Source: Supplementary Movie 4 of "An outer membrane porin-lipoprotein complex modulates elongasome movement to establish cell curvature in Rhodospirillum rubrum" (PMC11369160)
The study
The authors work with Rhodospirillum rubrum, a curved photosynthetic bacterium. They study PapS, an abundant protein with a putative peptidoglycan-binding domain, known from earlier work to form a complex with two outer-membrane porins, and ask where it sits in the cell and what it does.

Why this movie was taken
It is part of the description of how PapS is organised in the cell. Strain SP02 makes PapS fused to the fluorescent protein mNeonGreen in place of normal PapS. Exponentially growing cells were placed on agarose pads containing lytic agents (EDTA, polymyxin B, lysozyme and fosfomycin). Three representative cells (I-III) are shown side by side: phase contrast on top, PapS-mNeonGreen fluorescence (shown in cyan) below. Widefield microscopy, images taken 1 min apart; the printed clock runs from 0 to 10 min. Scale bar 3 µm.

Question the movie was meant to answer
How is the PapS-mNeonGreen signal distributed in each cell, and does that distribution change or stay the same over time on the lytic agents, compared with the cell's appearance in phase contrast?

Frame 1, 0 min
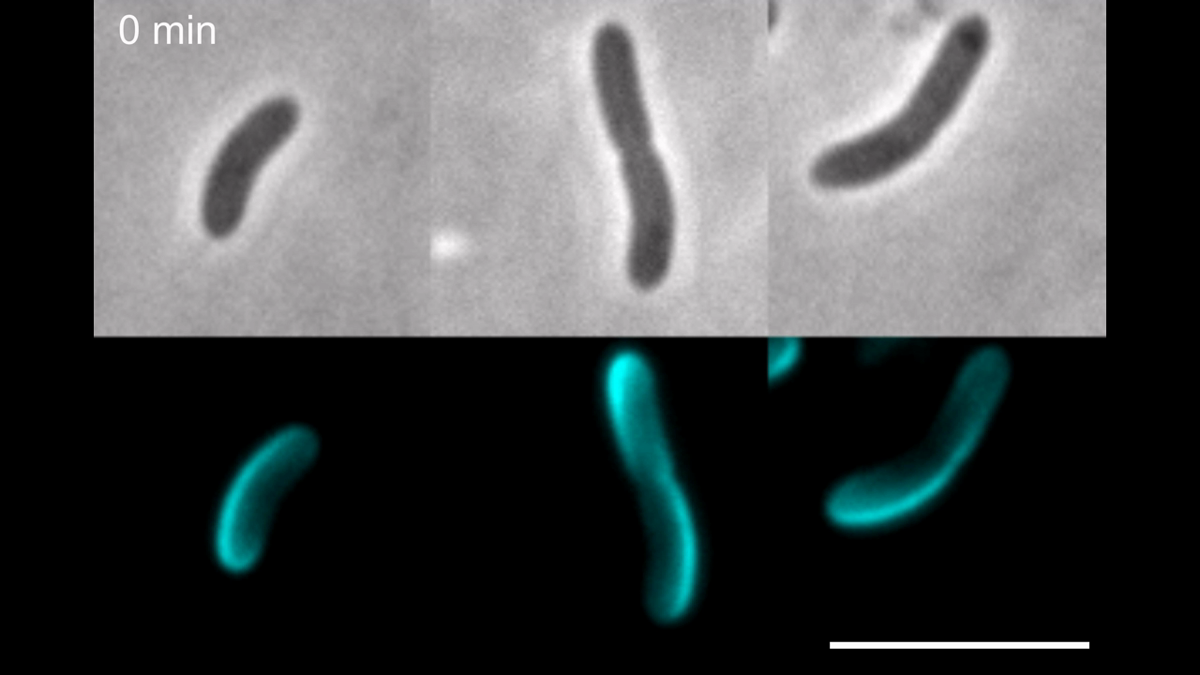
*Rhodospirillum rubrum* holds its curved, helical shape with a Gram-negative envelope: an inner membrane, a thin peptidoglycan wall that resists turgor, and an outer membrane. PapS, with its putative peptidoglycan-binding domain and its known complex with two outer-membrane porins, is well placed to link wall and outer membrane. The pad attacks these layers together: EDTA strips the divalent cations that bridge lipopolysaccharide, polymyxin B disrupts the membranes, lysozyme cuts the glycan strands, and fosfomycin blocks synthesis of new wall precursors. The test is whether PapS keeps its place as the envelope fails.

At 0 min the three cells still look intact, phase-dark with dense cytoplasm and smooth, curved outlines; cell II is constricted at midcell, so it was probably dividing. Pale granules with weak PapS signal already lie beside cell III, probably remains of a cell that lysed earlier. PapS-mNeonGreen is already asymmetric. It lines the outer, convex side of cells I and III as a continuous band, about twice as strong as the inner side along the middle of cell III. It fades toward one pole, strongly in cell III and more mildly in cell I. In S-shaped cell II the strong signal switches flanks across the constriction, as expected if PapS follows the outer face of a helical body. Such a sharp one-sided band suggests PapS is held in place rather than diffusing freely, though one time point cannot show that.

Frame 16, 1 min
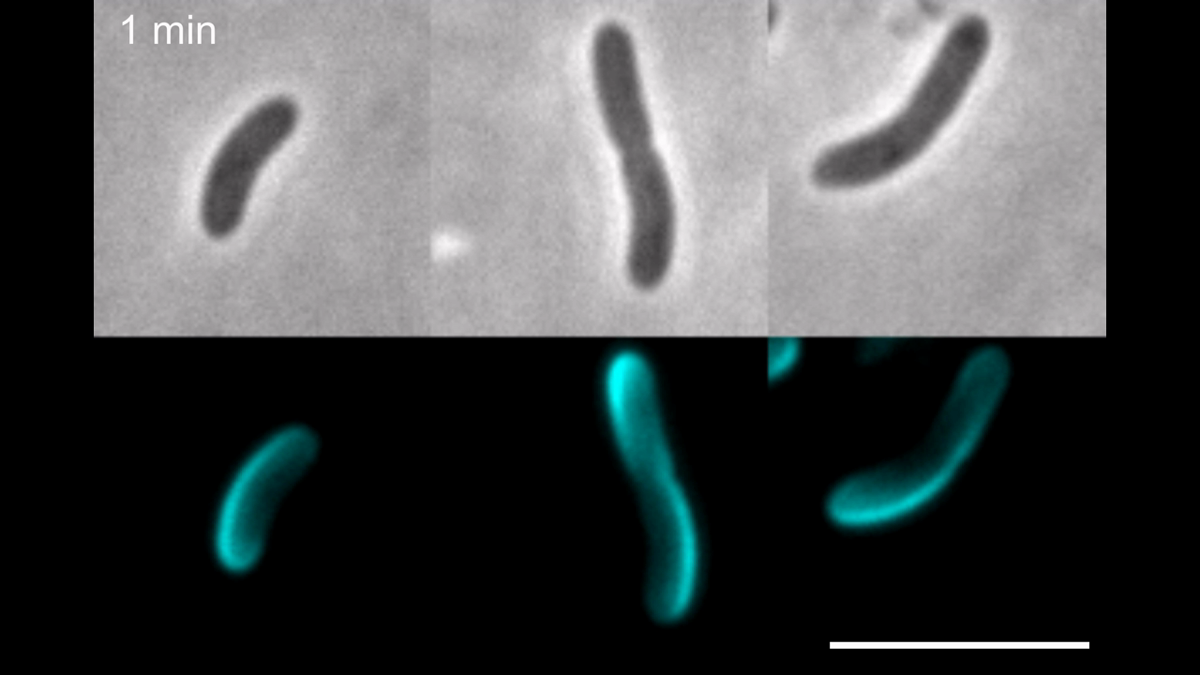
The lytic agents have not yet visibly breached any of the three cells. All stay phase-dark, with the same curvature and no bulging, so the wall is still bearing turgor and the cytoplasm has not leaked detectably. Damage may already be building up, since lysozyme must first get past the outer membrane and then cut many glycan strands before the wall gives way.

PapS-mNeonGreen also holds its pattern: the outer-side band in cells I and III, the weak pole of cell III and the switch of flanks in cell II are all unchanged. In *Pseudomonas aeruginosa*, a mobile periplasmic protein spreads across a cell within seconds [PMC3813593], so a full minute without blurring strengthens the case that PapS is anchored, probably through peptidoglycan, its porin partners or both. Exchange at fixed binding sites would look the same here. However, in the same study's bleaching experiment on an intact cell, the bleached half of a PapS-mCherry band stayed dark for about 15 min, so rapid exchange is unlikely. With the envelope still intact, the test of PapS during lysis has yet to come.

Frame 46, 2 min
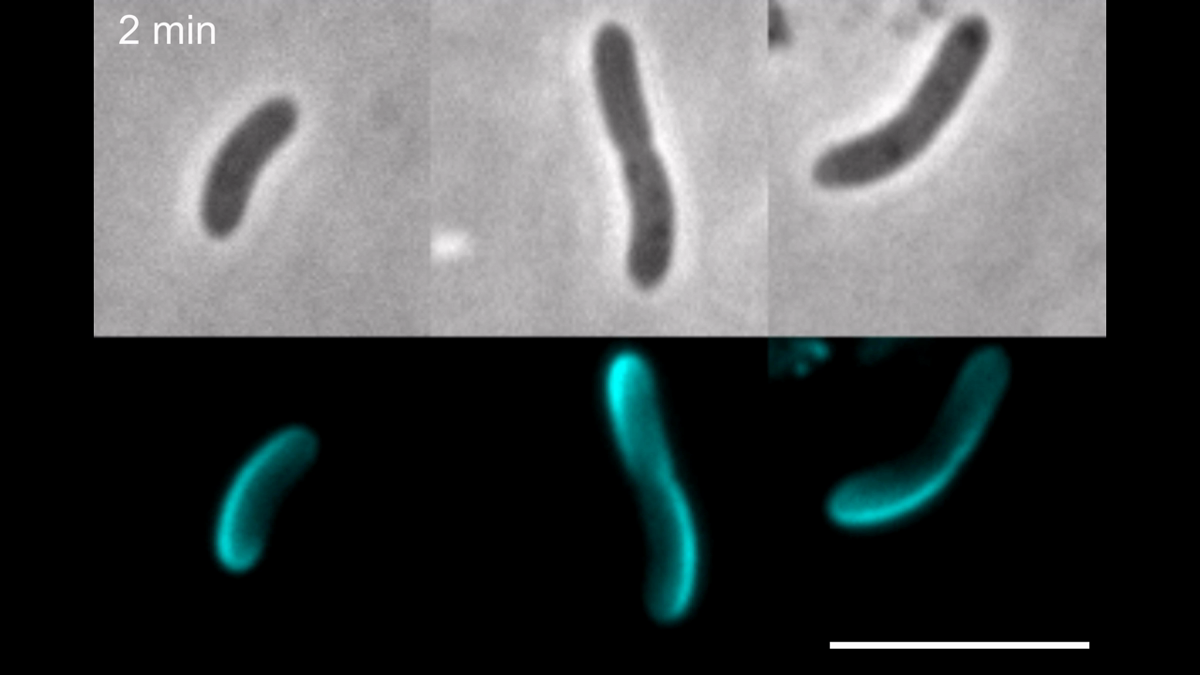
The lytic agents now appear to have broken a cell, though not one of the three being followed. In a neighbour cut off at the edge of panel III, PapS-mNeonGreen formed a smooth curved band at 1 min and is now dimmer and scattered in patches, while its phase outline has become ragged. That cell probably lysed within the minute. The PapS signal in view falls by about a third, and what remains is in clumps, suggesting that some of it stays on envelope fragments or vesicles, but most of the cell is out of view.

Cells I–III keep their curvature and width, so their walls still hold. A few darker spots stand out in cell II's cytoplasm, and a spot near the middle of III, already present at 1 min, looks rounder. The cytoplasm as a whole is no more uneven than at the start, so these spots are not evidence of clumping; a small focus shift could produce them. PapS keeps its one-sided band in all three, including the flank switch in II, so the agents have not displaced it.

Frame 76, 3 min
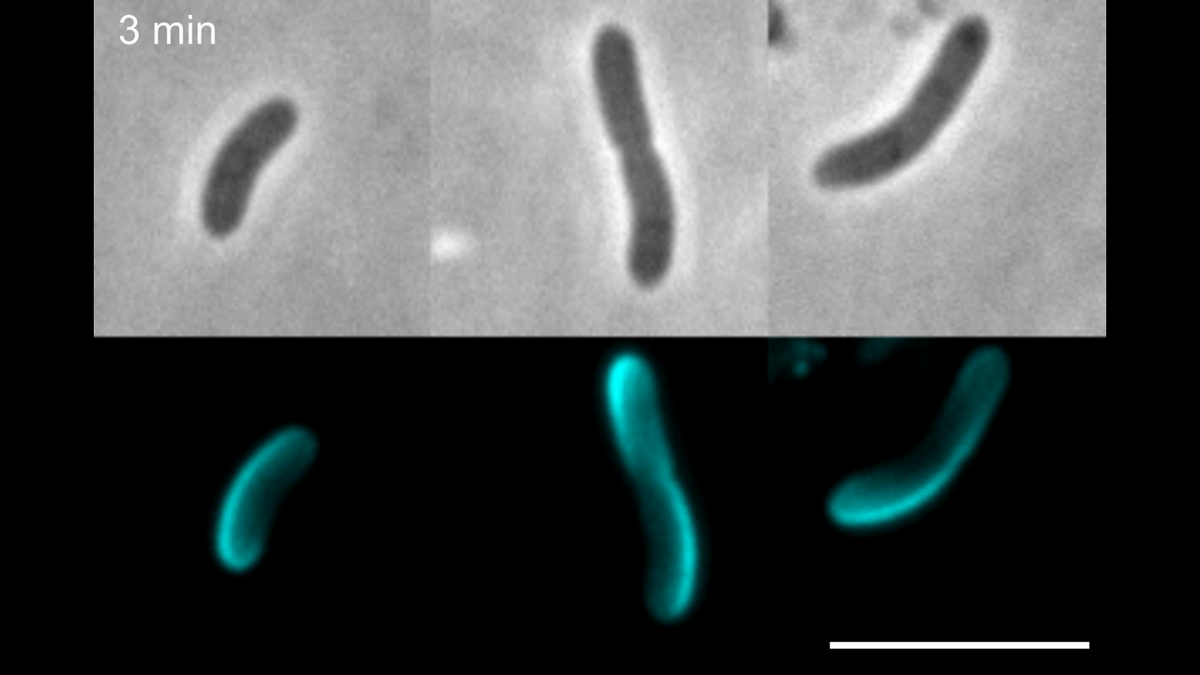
Cells I–III still resist the lytic agents. Each stays phase-dark with unchanged curvature and width, so their walls carry load at 3 min, when the neighbour beside cell III has already failed. Such differences are common in lysis assays and probably reflect how quickly lysozyme gets past each cell's outer membrane.

In the neighbour's remains, PapS-mNeonGreen dims further, and one bright clump fades more than the one beside it. The intact cells lose no more than about 2% of their signal in this minute, so bleaching alone does not explain this; the fragments are probably dispersing or drifting out of focus.

The dark spots in cell II have faded, while the one in III persists in place, so neither marks a progressive cytoplasmic collapse. The denser far end of cell II's lower half was already there at 0 min, so it is a standing feature of that cell rather than a response to the agents. PapS keeps its outer-side band in all three, including the flank switch in II, and its one-sidedness has not weakened at all.

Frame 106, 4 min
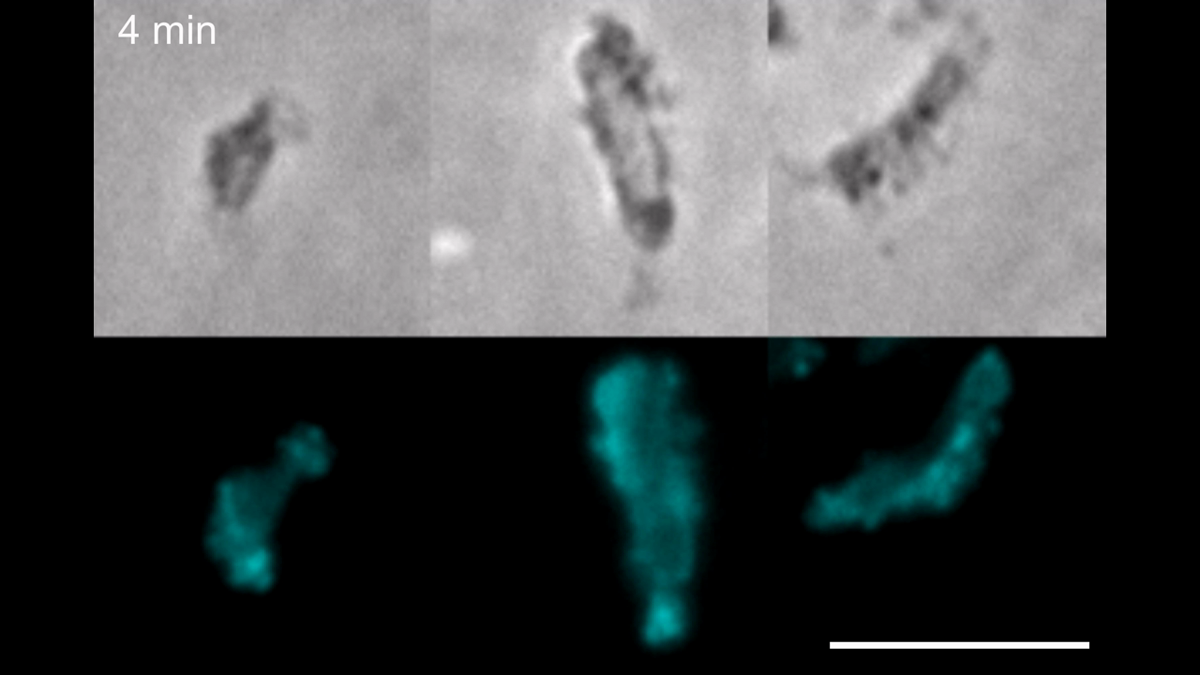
All three cells lysed between 3 and 4 min. The weakened wall probably gave way under turgor, and the membranes tore too, because the cells lose roughly 40–50% of their phase darkness and what is left is clumped. Cell I has collapsed to a ragged remnant, cell II is a widened ghost with a pale interior and one dense clump near its lower end, and cell III is a string of fragments. The bursts fall between frames, so their order is unknown.

The PapS-mNeonGreen band breaks up at the same step, and the signal becomes patchy and dimmer at its peaks, yet it stays on the remains. Most of that dimming is spreading rather than loss: the labelled area grows by about 20% in cells I and III and 60% in cell II, while summed signal falls only slightly in I, holds in III and rises in II. The one-sidedness nearly vanishes along the middle of cell III, from about 2:1 to 1.1:1, and in cell II's lower half; cell II's upper flank stays brighter. PapS material also shifts lengthwise, toward the lower pole in cell I and from the strong pole toward the middle in III. It marks pole regions that phase barely shows in I and III, and the faint remnant beyond cell II's dense clump. Much of PapS therefore seems bound to the envelope, probably through its porin partners or residual peptidoglycan. The band's order is lost when the envelope fails, whether because its scaffold is cut or because the envelope folds and overlaps.

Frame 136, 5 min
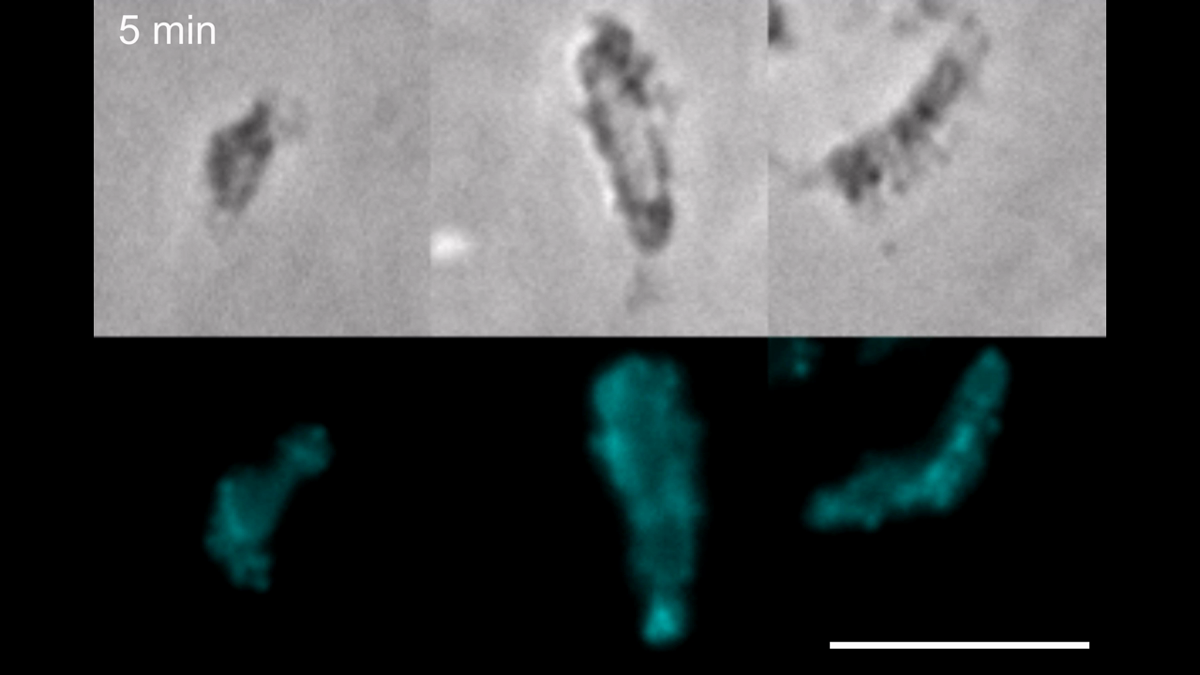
The collapse is essentially over: after bursting within a single minute, the three remains barely change in outline in the next. Little turgor is probably left to drive further expansion, and the agarose may help hold the debris in place. Slow loss continues in cell II's dense lower clump, which has loosened slightly, probably as residual cytoplasm disperses, while the pale wisp at cell I's upper end persists.

PapS-mNeonGreen stays on the remains. Cell III's signal keeps its curve and individual bright patches and loses only about 3%; cell II keeps its brighter upper flank and end clump but dims by about 14%. Unbound protein should have diffused away from such open ghosts, so this supports retention on envelope material, though it cannot separate porin from peptidoglycan binding. The exception is cell I's lower pole, where the material that gathered there at lysis loses half its signal while the rest of the ghost loses only about 4%. Uniform bleaching would not do that; a PapS-bearing fragment or vesicle probably detached or moved out of focus.

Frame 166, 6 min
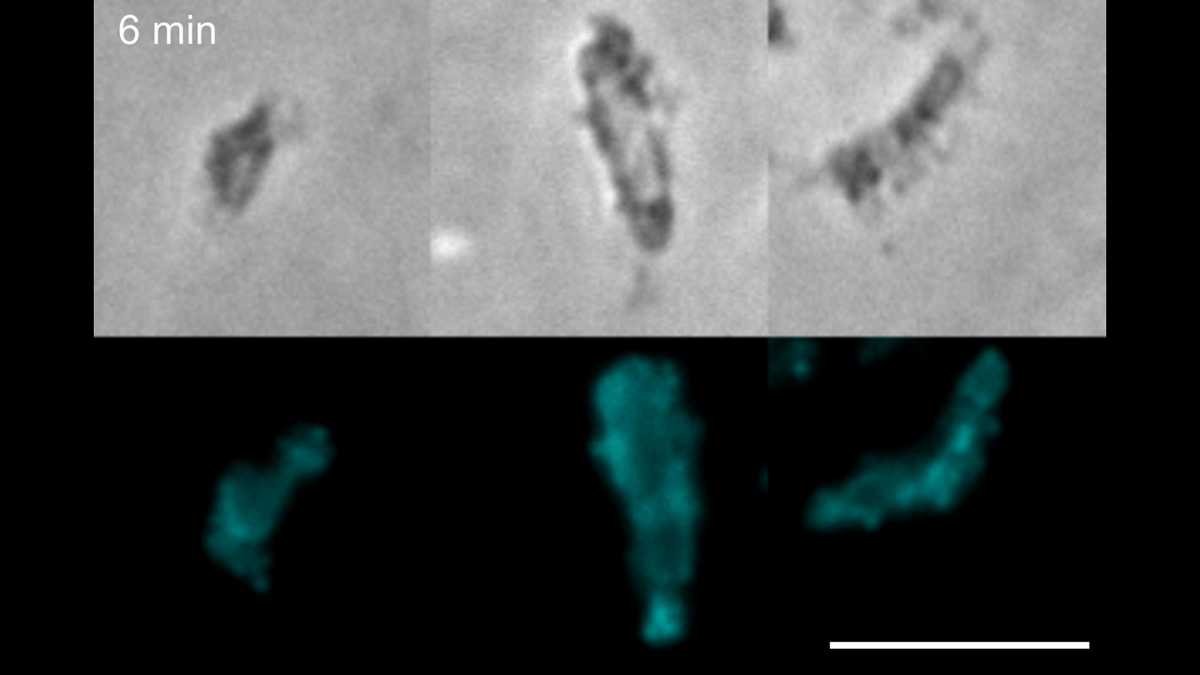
The three ghosts have settled into a nearly stable state, two minutes or more after bursting. With turgor gone, little probably drives further deformation, and the phase-dense residue in each keeps its shape. The faint wisp beyond cell II's lower end varies slightly but is not clearly being lost.

PapS-mNeonGreen persists with it. Cell II keeps its brighter upper flank and its end clump, which lies where phase shows only that faint wisp, and cell III keeps its curve and most of its bright patches. Soluble protein would be unlikely to hold such local differences in open ghosts for this long, so PapS is probably attached to slowly moving envelope material. Summed signal falls by less than 5% in each ghost, so bleaching and release are both slow now. Cell I's lower pole tapers and loses about a fifth of its signal, a continuation of its earlier loss, while the rest of that ghost does not dim. A faint speck of PapS signal appears at the edge of cell II's panel, possibly a drifting envelope fragment, but its origin cannot be seen.

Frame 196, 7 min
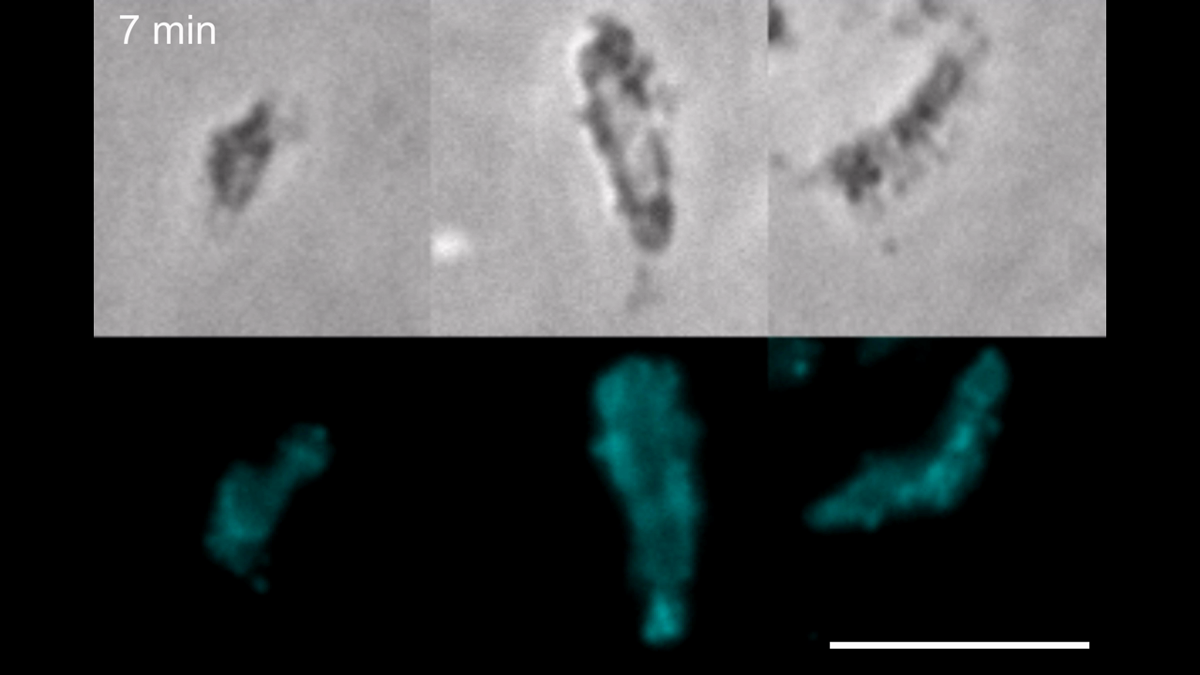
The ghosts stay mechanically quiet, and the clearest loss is again at the lower pole of cell I, probably as loosened envelope material moves or comes free. There the tapering tail of PapS-mNeonGreen has thinned to a nearly separate speck and the pole has lost about a third of its signal. The body and opposite pole keep their pattern but also dim by about a tenth, so a local loss is added to a small general one, which release, bleaching or a slight focus change could each produce. The speck may be a membrane fragment pinching off or one still joined by a thread too faint to see. Cell III's lower pole has also narrowed from blunt to pointed, though a small tilt or focus shift could do this.

Elsewhere PapS holds: cell II keeps its brighter upper flank and end clump, cell III its bright patches along the curve, and phase residue is almost unchanged. The speck at the edge of cell II's panel has disappeared, which fits a drifting particle but still leaves its origin unknown. Three minutes or more after bursting, most of the remaining PapS moves with the envelope remains, not independently of them.

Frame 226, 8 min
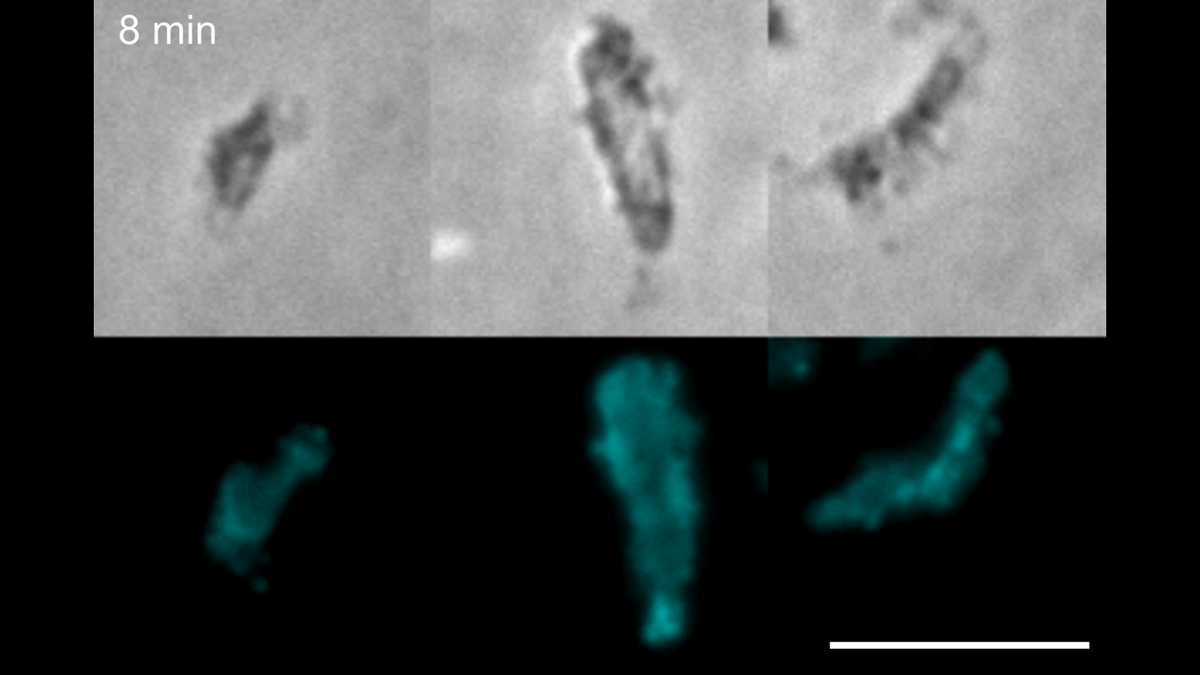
The three ghosts did not visibly change shape this minute, so four minutes or more after bursting, the envelope remains are close to a stable end state. Continued lysozyme and detergent-like attack by polymyxin B, if still under way, is not dispersing them at a rate this movie can show.

PapS-mNeonGreen stays with the same structures: cell II keeps its brighter upper flank and end clump, and cell III its bright patches along the curve. The small speck at cell I's lower pole has not drifted off, so that piece is probably still tethered or trapped against the agarose, and full release is not shown. Cell III's lower pole stays pointed, which makes a passing focus shift less likely. Cell II's ghost brightens by about a tenth along its whole length while I and III dim slightly; so even a rise is unlikely to be PapS gained or moved, and a focus or illumination change in that field is more likely. The faint signal beside cell II returns in the same frame, so its disappearance at 7 min was not a one-way departure, and it probably wobbles in and out of view or focus.

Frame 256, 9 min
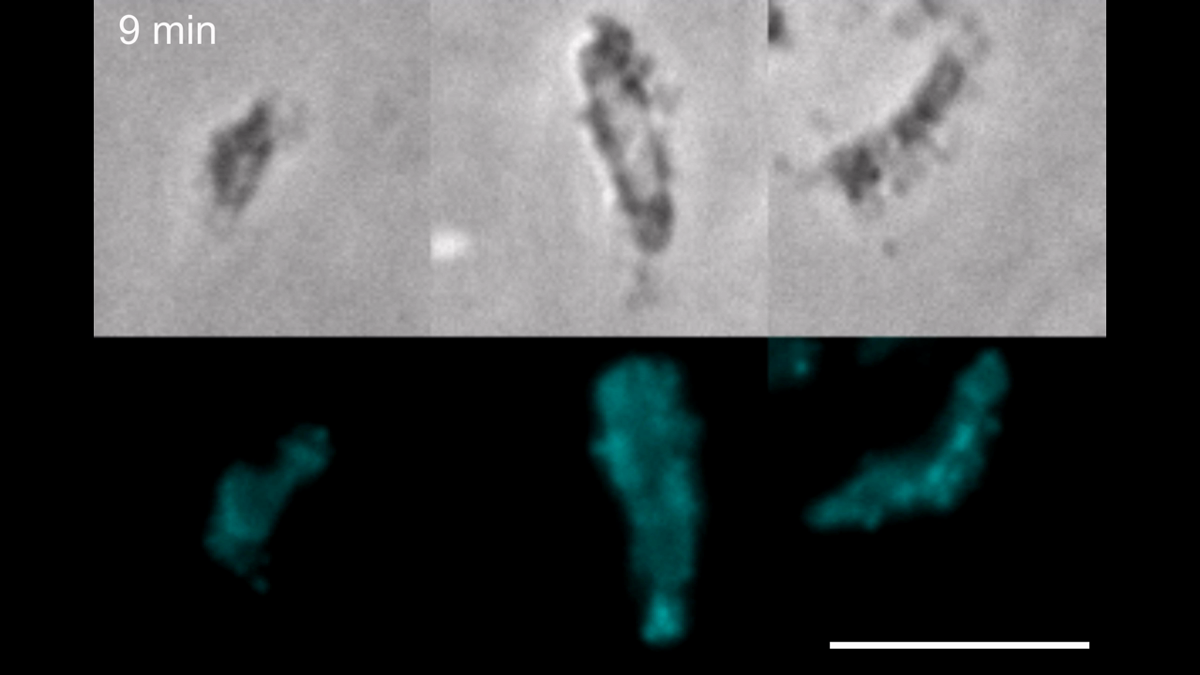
The envelope remains stay in their end state: five minutes or more after bursting, none of the three ghosts visibly changed form. PapS-mNeonGreen keeps its place on them, with cell II's brighter upper flank and end clump and cell III's bright patches along the former curve all still recognisable. Cell II as a whole dims by about a tenth, back to its 7 min level, and the signal at the edge of its panel vanishes again. The two changed together in both directions, which fits a passing focus or illumination change in that field and says nothing about PapS release. A faint round granule is now clearer beside the concave side of cell III in phase; whether it is drifting debris or was out of focus before cannot be told.

The speck at cell I's lower pole has again not moved away, so a tethered or trapped piece of envelope still fits best. PapS thus probably remains attached to slow-moving envelope material, although its original sharp band has not returned.

